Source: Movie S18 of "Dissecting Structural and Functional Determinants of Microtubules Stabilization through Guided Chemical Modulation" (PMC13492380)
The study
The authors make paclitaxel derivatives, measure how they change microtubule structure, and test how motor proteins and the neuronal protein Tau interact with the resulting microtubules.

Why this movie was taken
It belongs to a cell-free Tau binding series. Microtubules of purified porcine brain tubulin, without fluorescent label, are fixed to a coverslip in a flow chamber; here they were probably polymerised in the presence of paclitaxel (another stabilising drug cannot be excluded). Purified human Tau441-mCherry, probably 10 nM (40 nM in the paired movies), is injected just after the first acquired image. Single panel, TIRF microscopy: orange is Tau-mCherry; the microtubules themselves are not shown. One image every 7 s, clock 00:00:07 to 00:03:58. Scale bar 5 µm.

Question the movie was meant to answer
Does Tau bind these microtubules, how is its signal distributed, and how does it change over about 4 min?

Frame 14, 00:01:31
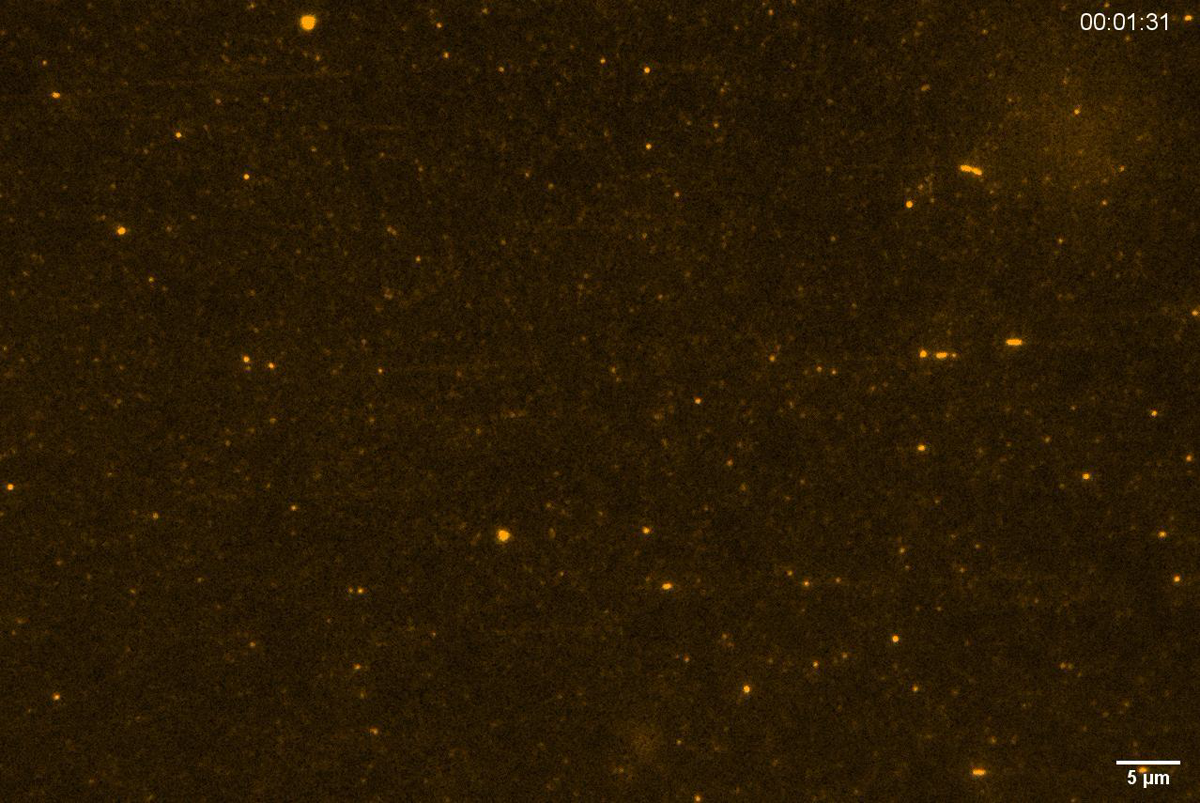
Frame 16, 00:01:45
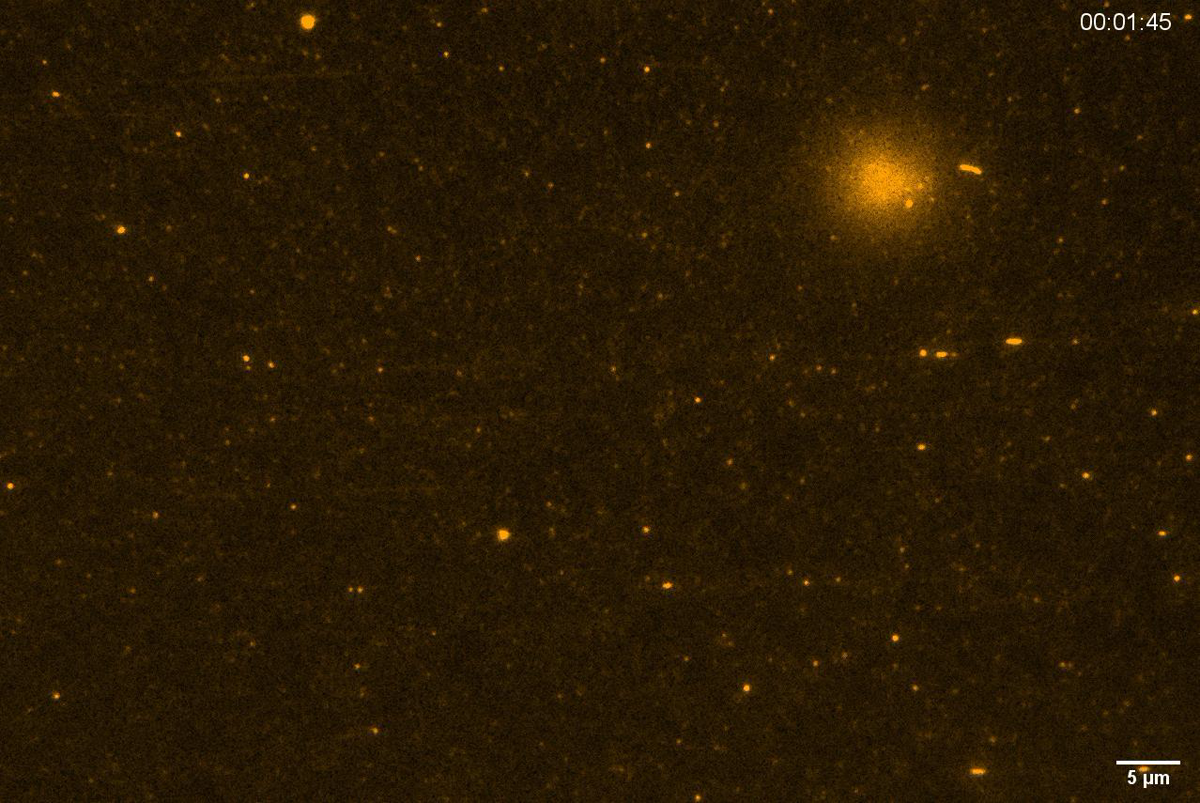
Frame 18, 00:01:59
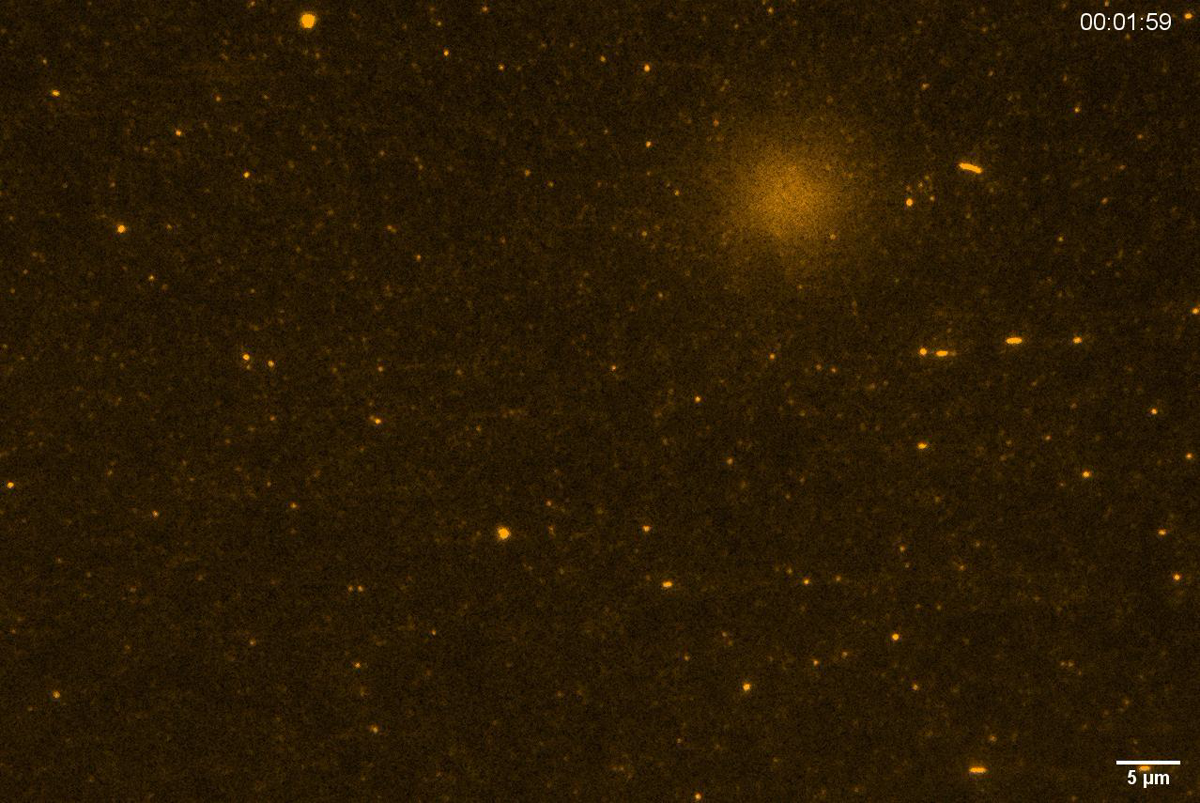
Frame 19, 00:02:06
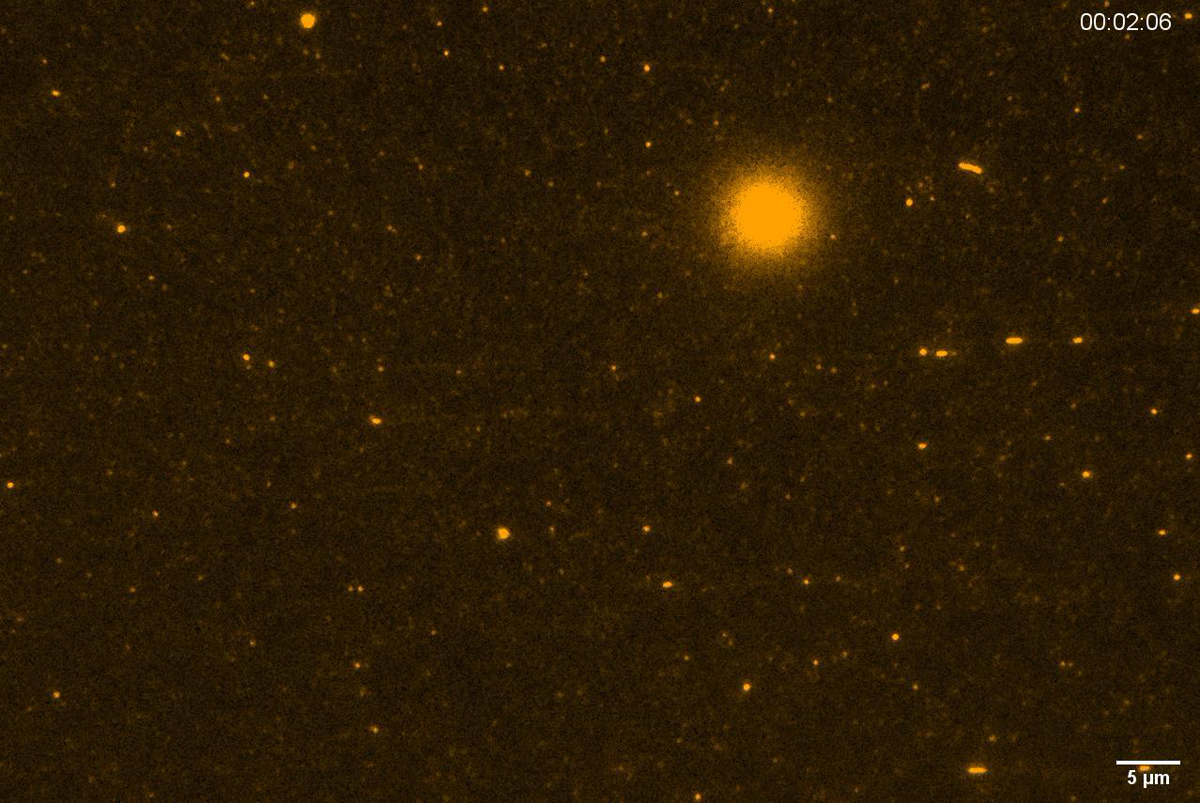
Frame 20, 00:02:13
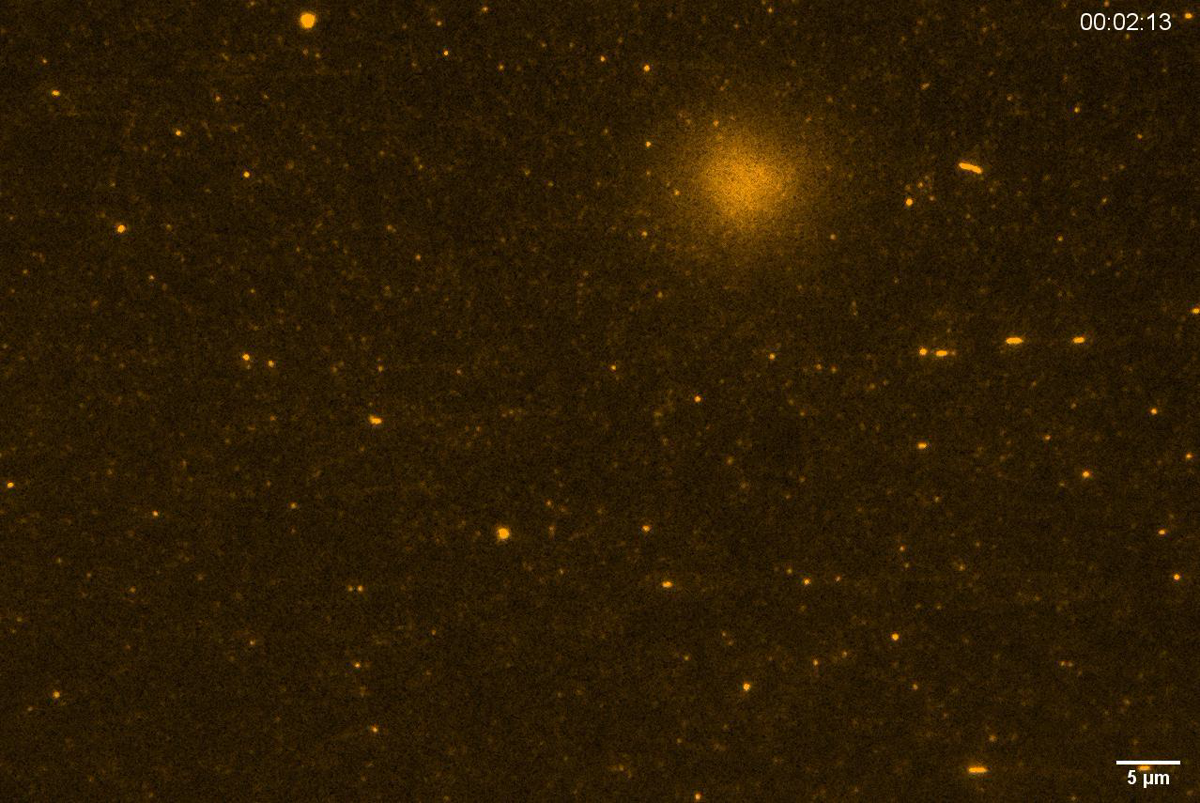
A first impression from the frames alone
Tau patches sharing one solution split into one that keeps spreading and others that stall. Seen: the lower-edge rod lengthens from about 1.1 to 3.2 µm between 1:45 and 3:58. The patch beyond the row stays near 1.3 µm from about 1:24, and its in-line neighbour stays near 1 µm from 2:13. Inference: a shared Tau supply, depletion or bleaching does not easily explain opposite behaviour at the same time, so something local to each microtubule probably sets the limit. Candidates are a lattice defect, a change in protofilament number, a microtubule end, a crossing filament, uneven drug occupancy or a surface anchor. Other work links Tau envelopes to lattice compaction. If compaction is needed here, an anchor that stops the lattice shortening could stop an edge. That is a guess.

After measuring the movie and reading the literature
Some Tau patches stall while others keep spreading
In one chamber, some patches of the protein Tau stop growing part-way along a microtubule while others keep lengthening, but whether a fixed local barrier or a chance pause stops them is not known.

Tau coats microtubules cooperatively, as dense envelopes that lengthen at their edges. The first reader saw one envelope lengthening while others stopped. That is confirmed. The lower-edge rod grows from 1.14 to 3.18 µm between 1:45 and 3:58, while the patch beyond the row holds 1.27 µm with a scatter of 24 nm over 22 frames and its neighbour 0.96 µm. The choice of threshold does not matter.

Counting changes the wording. Of 12 patches, 5 still lengthen late and 7 do not, but only 4 of those 7 are long enough to be called stalled envelopes. The natural unit is the edge: one side of a patch can move while the other is still, and edges pause and restart.

Diffuse Tau in the early frames faintly draws the bare lattice. Beyond the 8 edges of the 4 resolved stalled patches, 6 show signal above every control row, 5 of them free of a neighbouring spot. The two patches named by the reader appear to lie on one filament with bare lattice between and beyond them. So both ends having been reached does not explain those two. Depletion and bleaching fail because new patches start and grow after others have stopped. Abutting filaments remain possible without the microtubule image.

What stops an edge is not shown. In the one other low-Tau field opened (si_022), 2 of 6 filaments have near-still or paused edges and 4 of 6 fill without lasting stalls. There, one edge waited about ten frames and then advanced 35 px with no added Tau, which speaks against permanent barriers. On a second filament two edges barely moved in four minutes, and its gaps filled in the following movie of that field. Local, surmountable barriers fit (about 50%); chance pausing near balance is a serious rival (about 35%). Anchors, compaction, protofilament number and drug occupancy are all untested; biotinylated tubulin throughout does not favour the anchor guess.

The source paper reports progressive expansion and incomplete coverage, and measures early coverage rather than edges. Its kymograph figure could not be opened, nor could the founding envelope papers. PMC13128492, the nearest paper opened, describes growth and shrinkage at boundaries. File order is shifted, so the stabiliser here is uncertain. This is a real but modest edge-level detail of known behaviour, from one field plus one partial repeat.

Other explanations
1. Random pausing near the balance of growth and loss, no fixed barrier: about 35%. For: a spontaneous pause and restart in si_022, and pause-then-move of the wide patch and rod edges here. Against: 22 frames with SD 24 nm excludes a freely wandering edge, but not rare steps.
2. Filament ends: about 10% as the full answer. Against: lattice signal beyond 5 usable edges of 8. For: the left edge of (376,418) and the right edge of the row's middle patch show no signal above controls. Two abutting or overlapping filaments cannot be excluded.
3. Depletion or bleaching of shared Tau: against, new patches start at about 1:45 and 2:30 and grow while others are still. Under 5%.
4. Display clipping: slopes agree at three thresholds. Under 3% for the rod and the two named patches; not excluded for the three small spots.
5. Surface anchors stopping compaction: tubulin was biotinylated in the protocols read, so growing filaments probably carry anchors too; not favoured, untested.
6. Crossing filament: none seen in the early average, but a filament with little Tau would be missed.

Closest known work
Nearest opened: PMC13128492 (passages): Tau envelopes on taxol microtubules, growing and shrinking only at their boundaries, with kymographs. What is left here: neighbouring edges in one field with different fates, measured for minutes, several stopping with bare lattice beyond.
PMC13492380 (source, opened): same experiment; expansion and incomplete coverage, no edge-by-edge analysis in the text.
PMC13619133 (opened, passages): sharp boundaries, about 32% coverage on taxol microtubules; summarises that compaction is needed and GMPCPP prevents it; endpoint data.
PMC13714281 (opened, passages): compaction once Tau occupancy passes a threshold; no stalling in passages read.
PMC8713758 (search abstract only, not opened): stabilisers favouring different protofilament numbers produce lattice defects; not about Tau.
Not readable: ids tried from memory for Siahaan 2022 and Tan 2019; Siahaan 2019 not found. They may already show such edges.

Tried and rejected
Matching the main field to si_019, si_021, si_022, si_023 by cross-correlation: no match (max 0.07), so resumption at 40 nM could not be tested on these patches.
si_030 opened as a possible follow-on: a cell movie.
Dark fixed gaps in si_021 not counted: they may be breaks between filaments.
Threshold 90 for the row of three discarded, neighbours merge.
My first draft said the si_022 edge stayed within 735-741 px for 30 frames; fixed-threshold sampling also gave 724-725 px in two sampled frames, so it was re-tracked by steepest slope and reworded.
I also first suggested that the wide patch's left edge is a filament end; the signal to its left exceeds controls (6.1 against 5.2), only narrowly, so that is withdrawn as an assertion.

